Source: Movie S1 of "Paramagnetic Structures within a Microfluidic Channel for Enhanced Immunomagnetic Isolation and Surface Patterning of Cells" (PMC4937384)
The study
The authors mould stripes of cobalt ferrite nanoparticles onto the glass of a microfluidic channel, place a permanent NdFeB magnet outside it, and study how magnetically labelled cells behave in the flow.

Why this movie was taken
It shows the setting in which the magnet covers the entire striped area; other movies use a different magnet position or no stripes. The cells are RAW 264.7 mouse macrophages, tagged with 4.5 µm magnetic beads through an anti-CD11b antibody and stained with calcein-AM (green). They are pumped through in PBS with 7% dextran. Single fluorescence view, 2X objective, inverted microscope. The seven dark horizontal bars are the magnetic stripes, each 160 µm wide, 4.5 µm thick and 5 mm long, in a channel 2.4 mm wide and 100 µm deep. Flow runs along the stripes; its direction is not labelled. Frame interval, total time and this movie's flow speed are not stated; no scale bar or clock is visible in the frames supplied.

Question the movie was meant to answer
How do the labelled cells move through the channel, and where, if anywhere, do they stop relative to the stripes over time?

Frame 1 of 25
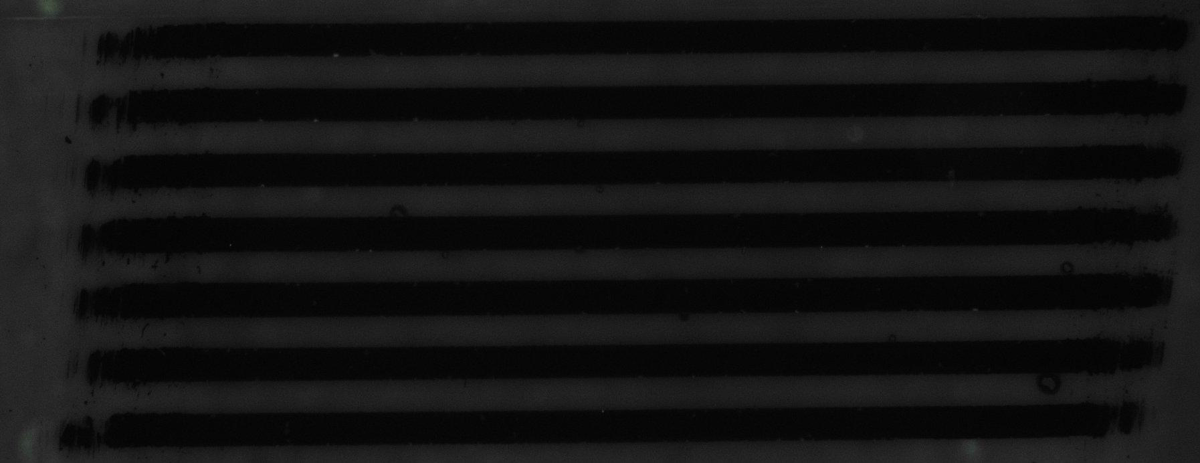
The system is a suspension of RAW 264.7 macrophages that carry magnetic beads on a surface protein and are pumped past a magnetised floor. Each bead's antibody grips CD11b, the αM chain of the integrin Mac-1, which macrophages display in abundance, so any pull on the bead is passed to the cell through its membrane. Calcein-AM becomes fluorescent only after esterases inside the cell cleave it, and an intact membrane holds the product in, so a bright cell is a living one. Flow drags each cell along the channel. The external magnet magnetises both beads and cobalt ferrite, and the steep field gradients around the stripes should draw tagged cells toward the glass. A cell stops where magnetic attraction and wall friction outweigh drag, which probably depends on its bead count and its height in the flow. The experiment asks where that happens.

For now the channel is essentially empty of captured macrophages: no sharp, bright cells sit on the stripes, along their edges or at their frayed ends. A few faint, blurred glows near the margins may be cells out of focus or in motion, but one frame cannot show this. The opaque stripes could also hide cells if viewed through them.

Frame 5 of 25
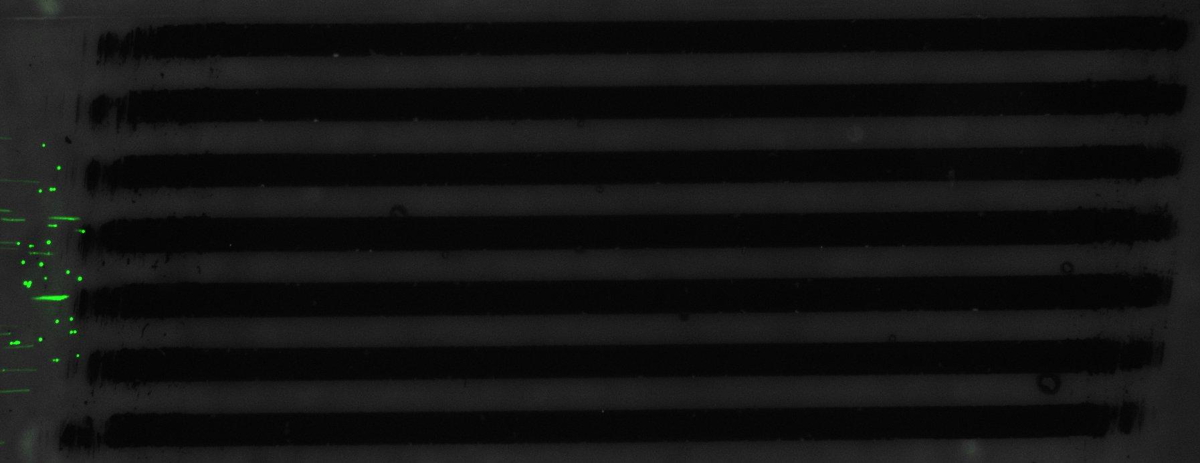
The first labelled macrophages have entered at one end of the stripes, and many slow sharply before reaching them. This sets the flow direction: from this end along the bars. Cells carried fast smear into streaks within one exposure, while slow or stopped cells stay round. A few streaks end downstream in a round spot, as if a cell met the glass and braked within the exposure, though chance overlap is possible.

Most round cells lie on bare glass just upstream, with one or two at the frayed tips and none visible in the lanes beyond. The pull therefore seems to start ahead of the stripes, probably where the fields of the magnet's edge and the stripe ends change steeply. Some cells sit in pairs or clumps, perhaps because magnetised beads attract one another. Whether they hold or creep is not yet clear.

The faint marginal glows I mentioned have not moved, so they are probably fixed background rather than cells in transit.

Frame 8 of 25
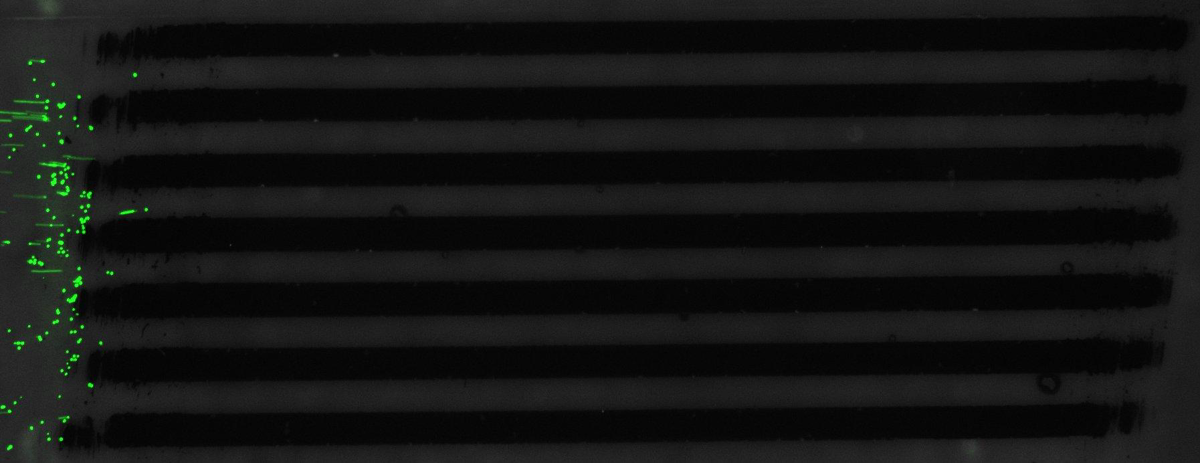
The macrophages now mostly hold once caught, and the entrance to the stripes fills with living cells. This answers my earlier doubt: many round cells keep their position from one frame to the next, so magnetic pull and wall friction beat drag there. A bright clump that was streaking at frame 5 braked at a stripe tip and has stayed. Captured cells lie in a loose band on bare glass and a denser row along the tips, while long streaks show others still arriving fast.

Some cells need more than one stop. An upstream clump left its place and probably joined the cells at the fifth stripe's tip. Between the third and fourth stripes a cell slides downstream, smearing as it goes, and a single cell between the first and second stripes has moved on about 0.13 mm. Such cells may carry fewer beads. Between the fourth and fifth stripes a second cell has settled directly behind a stationary one, perhaps through bead-to-bead attraction, though a shared field maximum would also place them together.

One faint, straight trace about 0.9 mm long appears in frame 6 well down the lane between the sixth and seventh stripes. It is several times longer than the streaks at the entrance, so something dim is passing much faster, probably a cell carried high in the flow, poorly tagged or untagged. Nothing has stopped that far down.

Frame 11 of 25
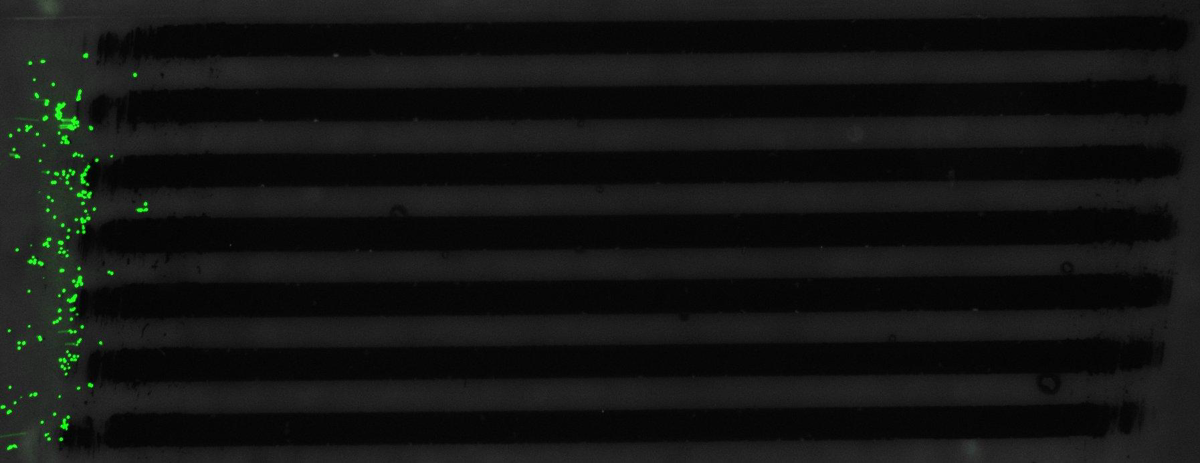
The macrophages keep accumulating at the stripe entrance, and the slider between the third and fourth stripes has also been caught. It came to rest against the cell already stopped ahead of it in the same lane, and another cell streaking down this lane was followed by a third member of the cluster. All three now hold still, as does the single cell that slid between the first and second stripes. The trio favours magnetised beads pulling neighbours together, though a shared field maximum still fits; the single cell shows that a slider can also stop without touching another.

At the third stripe, newly caught cells line the rounded tip in an arc, as expected if attraction is strongest where the magnetised ferrite ends. The second stripe's approach has also grown denser. Most earlier cells, including an upstream clump, have kept their places against drag.

Long streaks are now rarer and several are short, so fewer fast cells are arriving; a thinning supply or slower flow could explain this. No cell has stopped in the lanes beyond. A very faint, broken line far down the first-to-second lane in frame 10 may be another fast passer, but it is close to the noise.

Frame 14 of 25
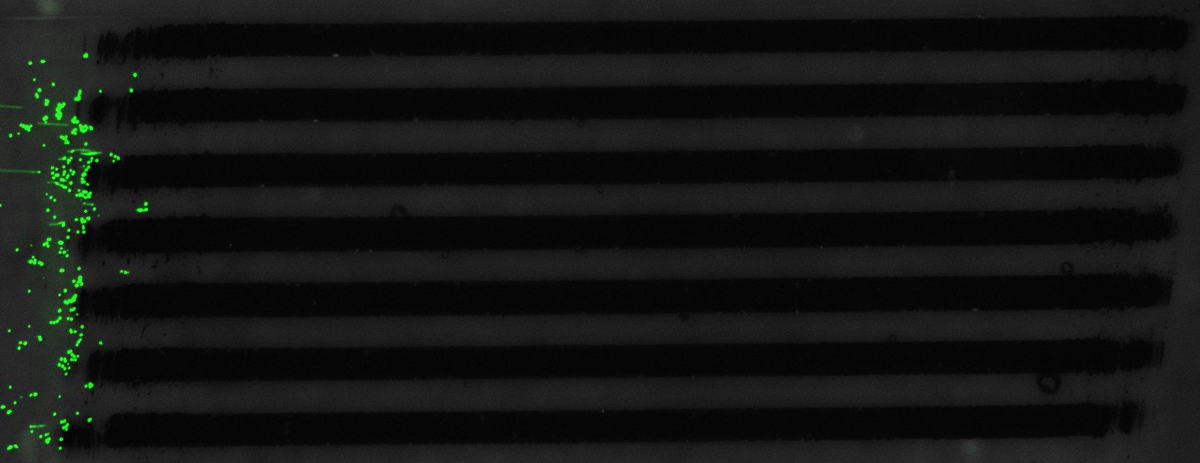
The macrophage supply has picked up again, mainly toward the second and third stripes, so the lull was brief. Long streaks reach this region repeatedly, and the glass ahead of the third stripe fills with round, stopped cells, while the lower half of the channel gains roughly half as much, partly at the seventh stripe. Cells are therefore delivered unevenly across the width, probably as a crowded stream.

The catch also reaches slightly deeper. Two cells have stopped along the second stripe's near edge after a streak ran past its tip, and new arrivals have joined a lone cell beside the third stripe. Crowding or weaker bead loading could explain these longer stopping distances.

Holding is not permanent: the pair between the fourth and fifth stripes, held since frame 8, has been dragged about 60 µm downstream and looks smeared, so it is probably caught in mid-slide. What loosened it is not visible. The three-cell cluster one lane over holds, and no cells are visible farther along.

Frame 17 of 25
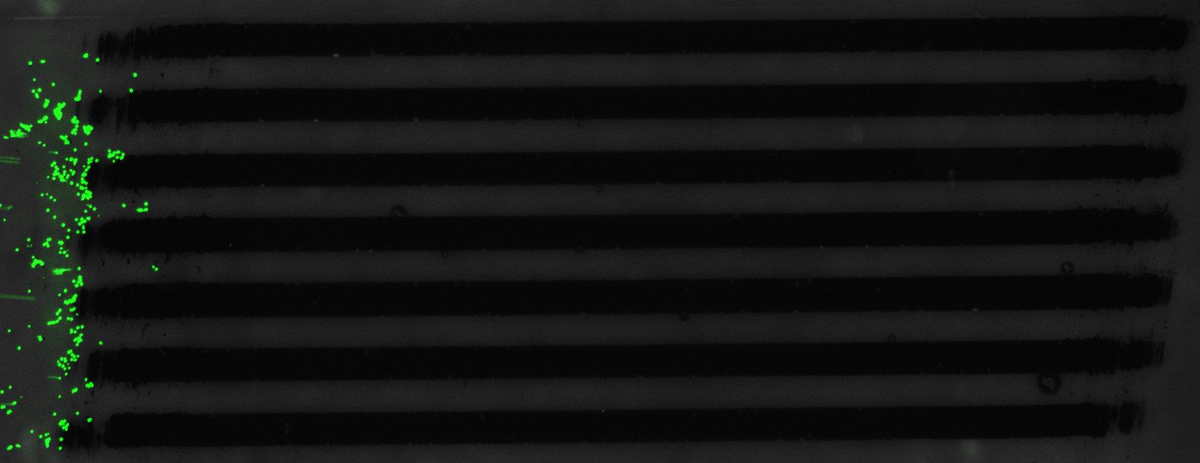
New macrophages increasingly stop beside ones already caught. Along the upstream corner of the third stripe's upper edge, four cells have become a cluster of nine or ten, as successive streaks ran past the tip and stopped there. Bead-to-bead attraction, a local field maximum and physical blocking could all contribute. A fourth cell has stopped a short gap behind the trio in the next lane; without contact, its stop suggests that the stripe field or wall friction can hold a cell there.

The loose pair between the fourth and fifth stripes finished its slide: it moved another 0.13 mm or so, turned, and by frame 15 had stopped about 0.3 mm past the tips, where it stays. Drag can therefore carry caught cells to a new holding point without freeing them for good.

Cells are also moving as clumps. One smears beside a held clump upstream, where two doublets sat in frame 16, and another ahead of the fourth-to-fifth lane, where a held pair sat. Newly arrived clumps may have swept up these cells, or the cells themselves may have let go. A streak toward the fifth stripe shows delivery is broadening again. The remaining lane length holds no visible cells.

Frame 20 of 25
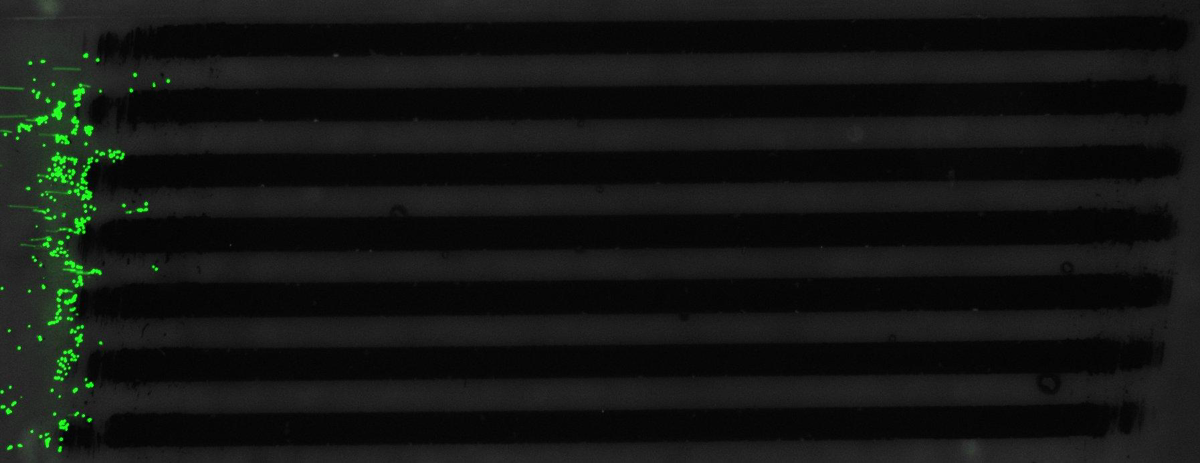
Macrophages now arrive in a denser burst, and the entrance still stops nearly all those visible. Streaks are numerous from the second to the fifth stripe but change little further down the width, so delivery stays uneven.

The clump moving ahead of the fourth-to-fifth lane slid just past the tips and held, and another streak now ends against it; drag can therefore carry a clump a short way before it anchors and gathers more cells. The older clump held upstream of the same lane has also let go, and similar clumped cells now sit about 0.12 mm nearer the tips. The other moving clump, upstream of the second and third stripes, probably joined the group waiting ahead of the lane between them, which gained several cells at once. Upstream glass thus keeps passing cells on to the tips.

Along the third stripe's corner, new cells begin to bridge the tip arc and the corner cluster. A cell is slowing behind the trio one lane over.

Two cells have also stopped singly in the first-to-second lane, one after a long streak. They touch no captured neighbours, and one is now the farthest along the channel, about 0.3 mm past the tips like the loose pair. This supports the stripe field or wall friction holding cells unaided. The loose pair has not moved again.

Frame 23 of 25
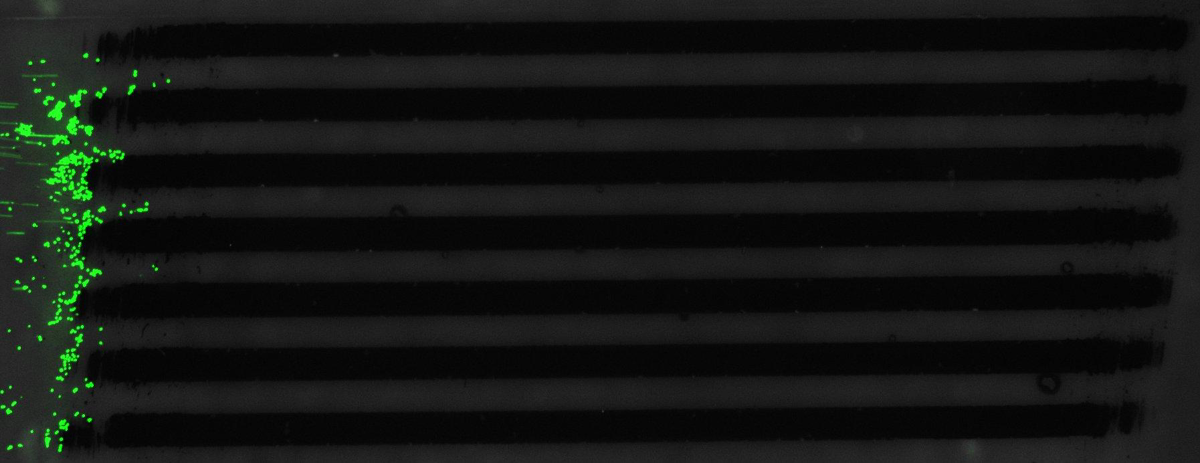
The entrance is now rearranging from scattered single macrophages into compact clumps, because the catch both gains new cells and shifts under drag. Ahead of the second stripe, a small held clump let go, slid a short way downstream and lodged against cells already waiting near the tip. Farther upstream, a chain stayed anchored and grew into a dense cluster as streaking cells reached it. Bead-to-bead attraction would favour such merging, while a larger clump probably also feels more drag.

Along the second stripe's upper edge, two small groups have formed where single cells sat, perhaps partly from cells shed at the row upstream. The arc and corner cluster at the third stripe are now nearly continuous. The cell slowing behind the trio stopped, and another followed it.

Fast streaks arrive again toward the second to fourth stripes, yet the deepest single cells and the loose pair hold, and no cells are visible beyond them. The entrance is not visibly saturated.

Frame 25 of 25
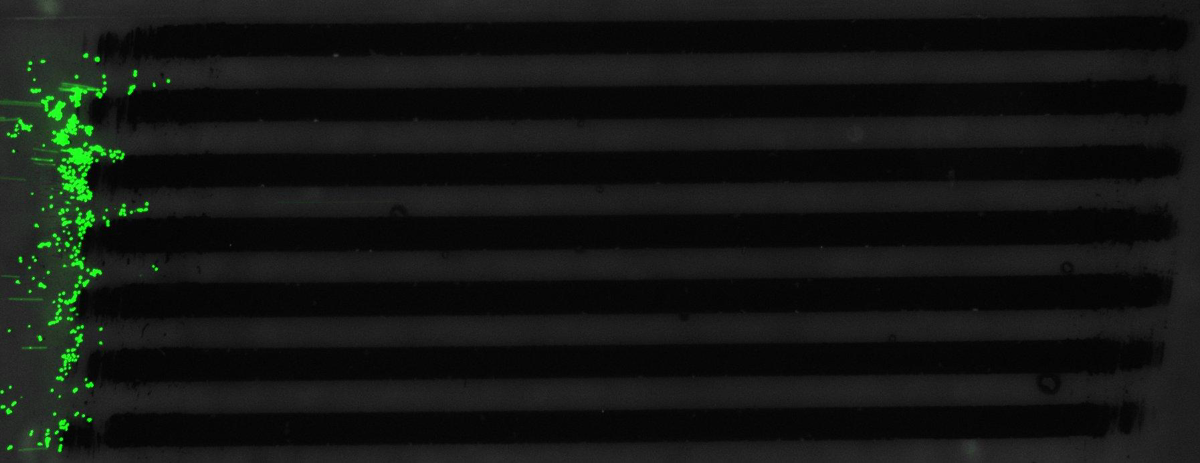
The macrophages that had just piled onto the upstream chain have come off again, and they probably feed the catch closer to the stripes. The cluster smeared downstream in frame 24 and is now about as small as the chain was before the pile-up, with most of its core still in place, so the original cells stayed anchored while the latest additions did not. At the same time the clump between the second and third stripes swelled, and a compact mass filled the third stripe's corner, joining arc and cluster. Fresh streaks also reach this area, so the split between shed and new cells is unclear.

Upstream glass therefore seems to hold many cells only provisionally, while the tips keep them better, probably because the field gradient is steeper there.

A few cells have been added along the third-to-fourth lane, but the deepest singles and the loose pair stay put. Two faint, long traces lie well beyond them, a barely detectable one between the first and second stripes in frame 24 and a clearer one, about 0.6 mm long, between the third and fourth in frame 25, probably dim cells passing fast. To the end, living tagged cells stop almost entirely at the entrance, unevenly across the width. None visibly settle farther down, though some probably pass, and untagged or dark stripe-hidden cells would escape this count.

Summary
RAW 264.7 macrophages carry magnetic beads on CD11b, so a field gradient pulls the bead and, through the membrane, the living cell. Flow drags it along the channel; it stops where attraction and wall friction win. At frame 1 no captured cells were visible. By frame 5 cells were braking just upstream of the stripes, and by frame 8 many held position on bare glass and along the tips. From frames 11 to 17 the catch thickened, mainly at the second and third stripes, and stopped cells gained neighbours, including nine or ten at the third stripe's corner. A pair between the fourth and fifth stripes slid once, between frames 13 and 15, then held about 0.3 mm past the tips. By frame 20 arrivals were denser. From frames 20 to 25 the catch compacted: upstream clumps let go or shed recent additions while masses at the tips grew. Real times are unknown because the frame interval is not stated.

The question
Labelled cells enter as fast streaks, brake, and stop mostly in a band a few hundred micrometres deep at the upstream stripe ends, on bare glass and at the tips (frames 8, 14, 20, 25). A few stop just inside the lanes, none more than about 0.4 mm past the tips; some slide and are caught again. None visibly settle along the remaining stripe length. In the companion movie without stripes, fluorescent cells spread along the whole view and many keep moving, so the stripes probably help make the sharp entrance catch; in the one with the magnet over half the stripes, cells stop at many places along them. Capture is probably not complete: faint traces about 0.6 to 0.9 mm long run down the lanes in frames 6 and 25, with two weaker ones in frames 10 and 24, probably dim cells passing fast. Whether these carried beads is unknown. The movie answers where visible cells stop clearly, but capture efficiency and mechanism only partly. Cells hidden on dark stripes, unstained cells and more fast, faint ones could be missed, and the field was not measured here.

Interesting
1. New cells often stop beside caught ones and form clumps (frames 11 to 25). Magnetised beads are known to attract one another and chain (PMC11020374), but a shared field maximum, blocking or cell adhesion would also fit. Moderately sure of the pattern, not the cause. Test: vary beads per cell, and remove the magnet to see whether clumps separate.

2. Stopping distance differs: most cells stop at the entrance, a few go deeper (frames 8 to 20), and a few probably pass (frames 6 and 25). This could reflect bead load, hence CD11b level, or height in the flow. The difference is clear; the cause is a guess. Test: count beads on each cell, stain CD11b, and compare with stopping position.

3. Caught cells can still slide or detach (frames 8, 14, 20, 22, 24), so firm integrin adhesion probably has not taken over in those cells, perhaps because contact was short or the antibody blocks Mac-1. Moderately sure that holding is reversible. Test: remove the magnet after different holding times, with and without calcium and magnesium, using a bead antibody against another surface protein.

